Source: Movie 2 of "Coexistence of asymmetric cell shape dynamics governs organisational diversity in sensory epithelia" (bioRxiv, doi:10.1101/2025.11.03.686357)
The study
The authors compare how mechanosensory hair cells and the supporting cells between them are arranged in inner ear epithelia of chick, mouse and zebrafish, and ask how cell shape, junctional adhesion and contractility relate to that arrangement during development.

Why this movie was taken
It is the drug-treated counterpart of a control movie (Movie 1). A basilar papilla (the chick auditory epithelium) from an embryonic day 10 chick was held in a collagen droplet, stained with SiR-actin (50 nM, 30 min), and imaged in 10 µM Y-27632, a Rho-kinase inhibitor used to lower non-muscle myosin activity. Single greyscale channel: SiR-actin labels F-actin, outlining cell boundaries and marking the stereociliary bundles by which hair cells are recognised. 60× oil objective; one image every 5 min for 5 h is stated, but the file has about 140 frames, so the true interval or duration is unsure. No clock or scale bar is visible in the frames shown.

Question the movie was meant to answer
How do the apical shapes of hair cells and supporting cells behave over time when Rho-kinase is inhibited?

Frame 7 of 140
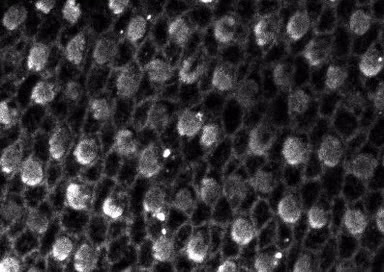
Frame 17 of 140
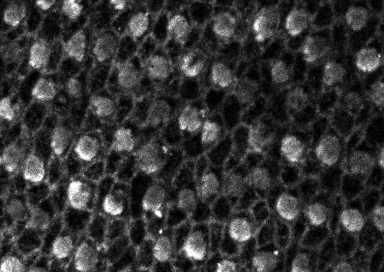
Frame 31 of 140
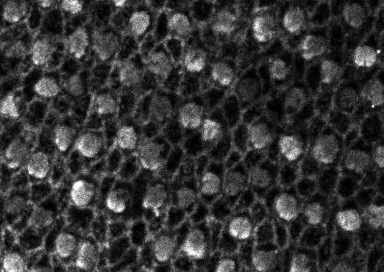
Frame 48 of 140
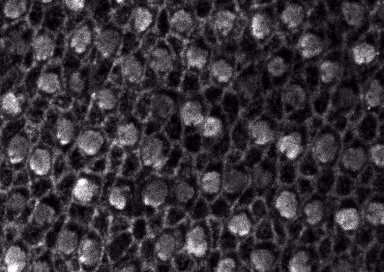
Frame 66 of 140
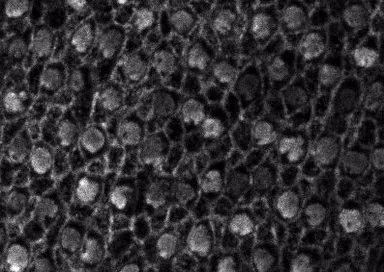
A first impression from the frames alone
Tissue strain reverses around the time a migratory process visits and withdraws. Earlier tracking had the sheet converging sideways until about frame 57, pausing, then spreading sideways and shortening at right angles from about frame 66. A cable-edged F-actin process enters from the right at frames 56-64 and is gone by 66. More processes come in on that same side at about frames 108-138, while right-side hair cells keep moving away from the left. Migratory cells are known to exert traction through cables and collagen. My guess is that mesenchymal or fibroblast-like cells outside the field pull on the explant or gel, so the epithelium could be deformed from outside while its own contractility is inhibited. That would also confound any shape measurement in this movie. The coincidence could be chance, or the explant may simply be settling.

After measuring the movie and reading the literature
Tissue strain reverses as a cell arm visits
In one drug-treated chick inner-ear explant, the cell sheet narrowed by about 4% and then stretched by about 8% along the same direction; the switch fell within the hour when another cell's arm reached over it, but what caused it was not tested, and most of the evidence we could gather speaks against the arm itself.

What could not be tested comes first. Only one treated movie and one control are available, with one process visit at the turn and nothing imaged beyond the field edge. Cause is therefore not established.

The movement is real. In the drug-treated sheet, 372 of 403 roughly horizontal pairs of landmarks shortened and then lengthened, and 51 of 52 landmarks took part. The sheet narrowed 4.1% along image x up to frame 54, paused, then widened 8.0% and shortened 7.1% along y from frame 66, with area almost unchanged. Optical flow agrees and a synthetic reversal is recovered. The turn in x is at frame 58, interval 57 to 63. An actin-edged process lies over the right side from about frame 56 to 65, and others come at about 105-138. The coincidence is real.

Several results speak against the process as trigger. Narrowing had slowed by about half before it arrived. The right third did not stretch while it was there. The stretch just after it left is ordinary, 40th of 75 windows for the sheet and 27th for the right third. Later widening is not detectably faster when a process is visible (p=0.54, a weak test).

Other results speak for some link. The turn falls inside the visit. The right third begins to stretch from frame 66, as the process leaves. Displacement grows steeply towards the right, as the first reader predicted for a pull from that side. Some of the fastest stretching, from frames 104-107, coincides with another process, although windows from 90-92, with none seen, are as fast.

The control also changes behaviour at frame 58, without a process in the frames viewed: 42 of 45 landmarks stop separating along x and approach. This is only a partial counterpart. Along y, and along its main stretch axis, the control does not reverse. It shows that deformation can change at this time without drug or visible visitor, not that the same event occurred.

Slow deformation of a mounted explant is the best account. Pulling from beyond the right edge remains possible for the late phase, and a gradient of movement within the epithelium would look the same.

The paper plots circularity to 305 min and, in what I read, reports neither strain nor processes. If frames are 5 min apart, that window ends near frame 62, and the calculated effect on circularity is small. Tissue-wide shear driven by neighbouring cells is known in mouse cochlear explants. The practical lesson is modest: check field strain before interpreting shapes, especially after frame 66.

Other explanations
1. The visible process triggers the reversal: about 10%. For: overlap in time and side, right-third stretch from 66. Against: prior slowing, no stretch during the visit, ordinary size of the burst after withdrawal (ranks 40/75 and 27/75), no rate coupling. n=1 visit.
2. Unseen cells, gel or explant margin to the right pull the sheet after frame 66, processes being a by-product: about 30% as contributor to the late phase (overlaps the best explanation). For: convex displacement profile, which is what the first reader predicted. Against: nothing outside the field is imaged, and a gradient of tissue-autonomous movement looks the same.
3. Optical artefact: about 5%. Opposite x and y strain at near-constant area excludes zoom; two methods agree. Progressive tilt is not fully excluded, and junctions dim late.
4. Delayed drug response: about 15%, within the best explanation; untested, with one movie per condition.

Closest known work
Nearest opened: PMC7550578 (passages): tissue-wide shear of hair cells in live mouse cochlear explants, attributed to sliding of neighbouring Hensen cells. Same: field-wide deformation of an ear explant, thought to be driven from outside the hair-cell region. Differs: mouse, developmental shear; no sign reversal or visiting process in the passages read. Left as new: only the measured reversal and right-sided gradient in one Rho-kinase-inhibited chick explant; no new mechanism.
PMC7935486 (keyword passages): cochlear duct flow and ERK; different scale. PMC3519890 (passages): chick cochlear macrophages lie mostly below the sensory epithelium or in the hyaline region; process identity here is unknown. PMC7688741 (passages): chick papilla explant culture, no strain in the passages read. PMC7537788 (not opened, search opening only): fibroblasts contract collagen gels.

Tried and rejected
Deflection of the two nearest landmarks (about 4-6 px, frames 54-60) as traction: they lie under the process. Post-withdrawal burst as a trigger: ordinary in size. Process-rate coupling after 66: not significant, low power, hand-scored presence; whole-movie p 0.06-0.08 mostly contrasts early with late. Absolute translation: stage drift cannot be separated. My earlier reading that the control simply reverses too was narrowed after testing all directions. Serious shape confound within the published 5 h: estimated small.

